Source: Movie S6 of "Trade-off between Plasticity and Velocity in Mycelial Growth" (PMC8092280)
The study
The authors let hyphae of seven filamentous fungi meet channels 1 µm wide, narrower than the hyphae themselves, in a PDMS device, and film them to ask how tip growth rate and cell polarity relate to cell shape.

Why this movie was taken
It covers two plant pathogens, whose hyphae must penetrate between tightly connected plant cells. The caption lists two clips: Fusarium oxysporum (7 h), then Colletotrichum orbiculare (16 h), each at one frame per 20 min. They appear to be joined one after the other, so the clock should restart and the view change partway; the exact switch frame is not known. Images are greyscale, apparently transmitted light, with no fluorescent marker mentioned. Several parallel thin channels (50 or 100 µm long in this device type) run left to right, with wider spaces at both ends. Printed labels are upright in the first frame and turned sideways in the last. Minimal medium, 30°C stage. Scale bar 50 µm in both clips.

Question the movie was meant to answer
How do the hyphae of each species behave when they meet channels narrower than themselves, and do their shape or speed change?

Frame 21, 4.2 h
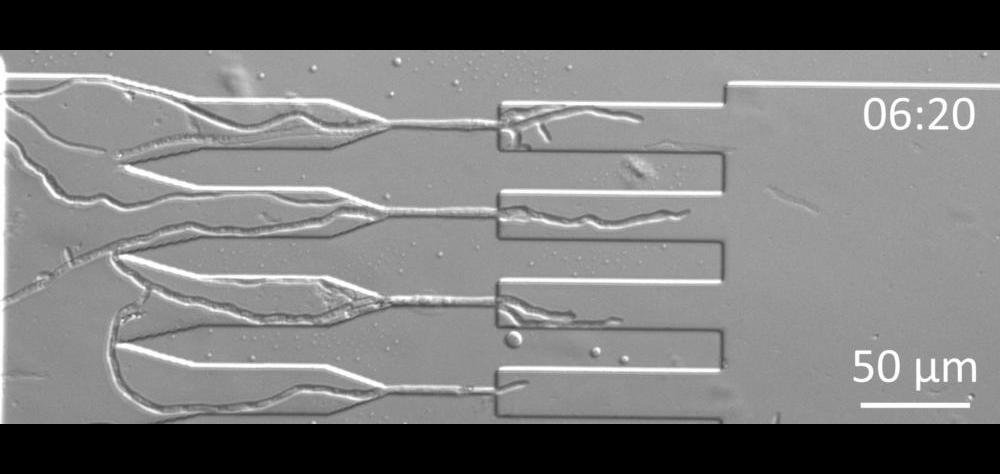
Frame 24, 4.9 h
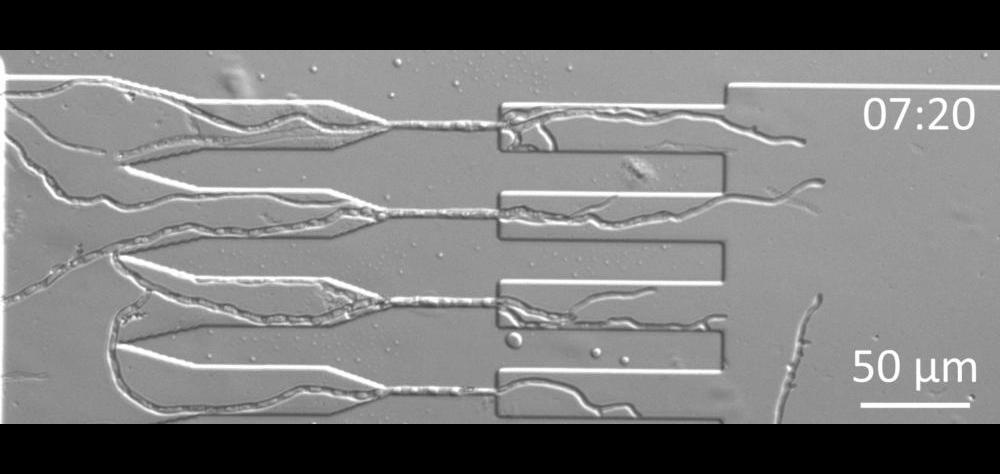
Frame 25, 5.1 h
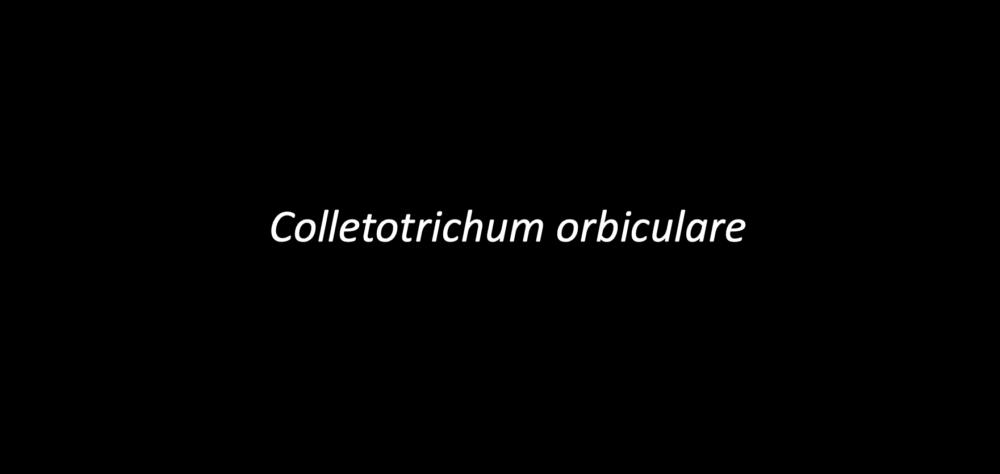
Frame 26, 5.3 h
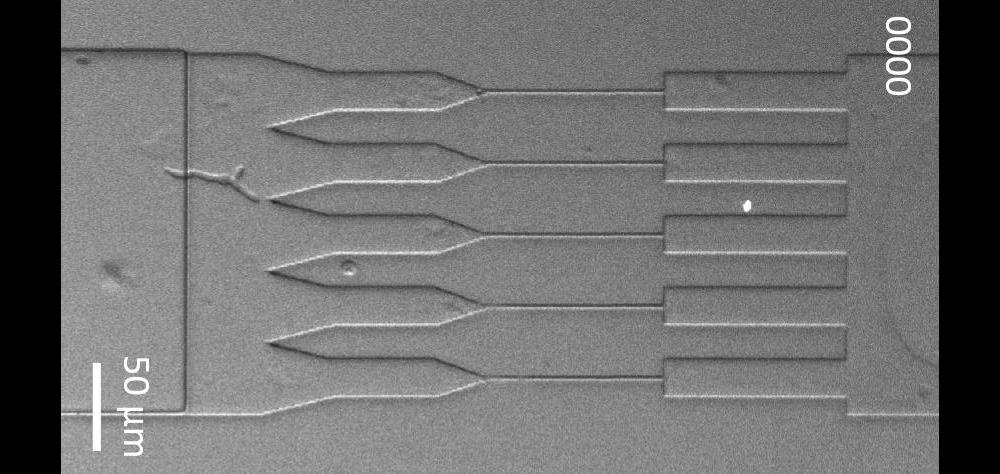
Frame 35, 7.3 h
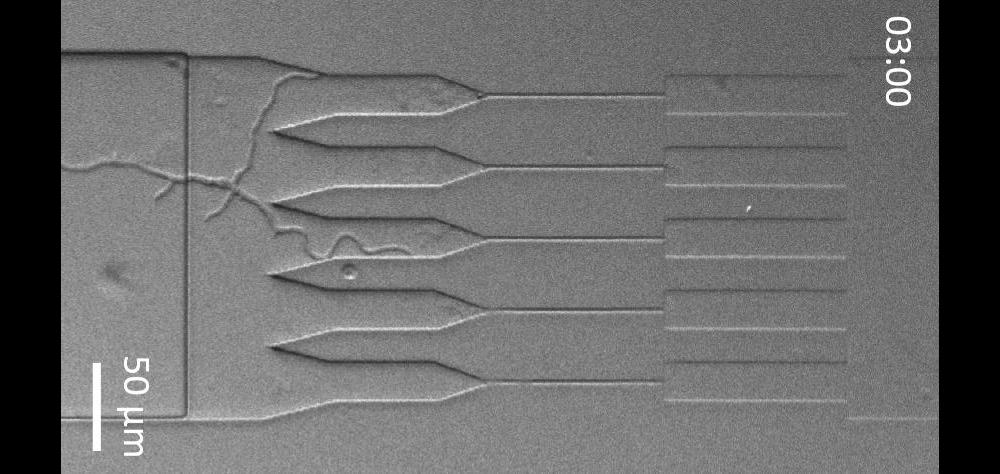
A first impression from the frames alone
Second tips repeatedly appear at or just past the exit. Frames: paired tips appear at Fusarium's third (by 05:00) and top (by 05:20) exits, and at Colletotrichum's third (about 08:00), fifth (09:20) and second (09:40) exits. Fusarium's second and Colletotrichum's top exit show no such early split. In Fusarium's third lane only one hypha was at the neck, so branching is the best reading there. Inference: release from lateral confinement may widen or split the focused growth zone, or supply held up in the neck may found a second polarity site. Two hyphae sharing a channel could look the same in the other lanes, and ordinary branching frequency is not controlled.

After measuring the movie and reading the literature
Second hyphal tips appear at narrow-channel exits
In 7 of 8 lanes where a hypha of two plant-pathogenic fungi left a 1-µm channel, a second growing profile later appeared at the exit; in 2 of those lanes timing favours branching at or inside the channel, as already described for another fungus, and the others could be hyphae sharing the channel.

A hypha that has squeezed through a 1 µm slit and re-enters open space must re-widen while keeping one growth site. The first reader noticed that in Fusarium oxysporum and Colletotrichum orbiculare a second tip often turns up at the slit's mouth, and suggested that release from confinement causes it. That cause could not be tested: there is no wide channel and no label, and a search for a second front inside the filled slit was uninformative.

The observation holds. All five named events are present at the stated times: Fusarium third lane frame 17 and top lane 18; Colletotrichum third lane 50, fifth 54 and second 55. Each new tip goes on elongating. Two lanes listed as unsplit gain a second profile later, Fusarium's second by frame 21 and Colletotrichum's top by about 61, faintly. So 7 of 8 exited lanes end with more than one profile at the mouth, 5 of 8 within 80 minutes; the eighth was watched for only three frames after exit.

Branching is favoured in 2 of those 7 lanes. In Colletotrichum's fifth lane one hypha lies at the neck until frame 54, when the second exit tip is already visible, and the next hypha reaches the neck only at 55. The second lane is similar but weaker. Even here an early branch at the neck could have travelled alongside unseen. The other five lanes are undecided: the reader's key lane, Fusarium third, is not cleanly single at its neck, and Colletotrichum's third releases two tips together from a crowded neck. Fusarium's third tip nearly stalled as its neighbour appeared, but tips in the Fusarium top and Colletotrichum third and fifth lanes did not, so stalling is no general precursor.

Other movies do not show one common response: A. nidulans shares channels, N. crassa swells and then branches, and A. oryzae and one KCl-treated N. crassa lane leave with single tips.

Figure 3, which uses this movie, and the text do not comment on these tips. The nearest known result is that N. crassa in tight channels branches immediately when confinement ends; a later F. oxysporum study counts branches after the channel and notes pauses and shared channels. What remains new is the timing in one clip each of two further species, without obvious swelling by eye. This is a new case of a known kind, of modest interest.

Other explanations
1. Two or more hyphae sharing a channel. About 0.3 as the sole cause in all lanes; plausible in 5 of 7 (C1, C3, F1, F2, F3). For: shown with nuclear label in A. nidulans; reported for wild-type F. oxysporum in 2025. C3 has clustered profiles at the neck from frame 40 and two tips together at 50; F1's funnel holds other textured filaments, and F3's neck is not cleanly single, with another profile there at 16-19. Against: timing in C5 and C2.
2. Ordinary branching at normal frequency, with branches made in the hidden 50-100 µm all delivered to the mouth. About 0.35 as sufficient for the clustering; not excluded, no control.
3. Stall or wall contact splitting the tip. About 0.1. F3's tip stalls, but with no wall ahead and the new tip arising behind it; F1, C3 and C5 did not stall.
4. Artefact. Under 0.03: drift of up to about 10 px was corrected and new tips elongate over several frames. C1 is the weakest event.

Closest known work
Nearest: PMC6613077 (opened): N. crassa in tight linear channels (n = 14) 'branched immediately upon cessation of the confinement' at an opening, both hyphae soon with their own Spitzenkörper. Same geometry and behaviour, different species, labelled. It nearly anticipates the finding.
PMC12345142 (opened): F. oxysporum, channels about 1.4 µm; plots branches within 100 µm after the channel, increased in mpk1Δ and gas1Δ; wild type sometimes pauses after exit, and several hyphae sometimes share a channel. Does not, in the passages read, single out mouth tips or delays.
PMC8092280 (source, opened): N. crassa multiple branches after swelling.
PMC7481688 (opened): T. helicus pauses linked to branching, 10 µm channels.
PMC12109565 (opened): branching and navigation programs in other fungi.
PMC11684722 (opened): F. falciforme branched very little in 5-10 µm channels.
PMC5431147, PMC8262946: search listing only.
Left as new: the timing of mouth tips in one clip each of F. oxysporum and C. orbiculare, without obvious swelling by eye (width not measured).

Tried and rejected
Second front or channel widening in the filled channel: the first front is detected clearly, a second is not resolvable, and apparent width drifts up in all Fusarium lanes including F4 as sharpness changes, so the null does not count. F2 and C1 as negative lanes: rejected, both gain a second profile later. F3 'one hypha at the neck': not upheld. Stall as a general precursor: rejected, only F3 stalls clearly. Branch density per µm as proof: rejected because of the hidden channel length and age. Absence in S2 and S8 speaks against a universal exit response. A mis-cropped C5 panel in a check was redone; automatic C1 tip positions were discarded.

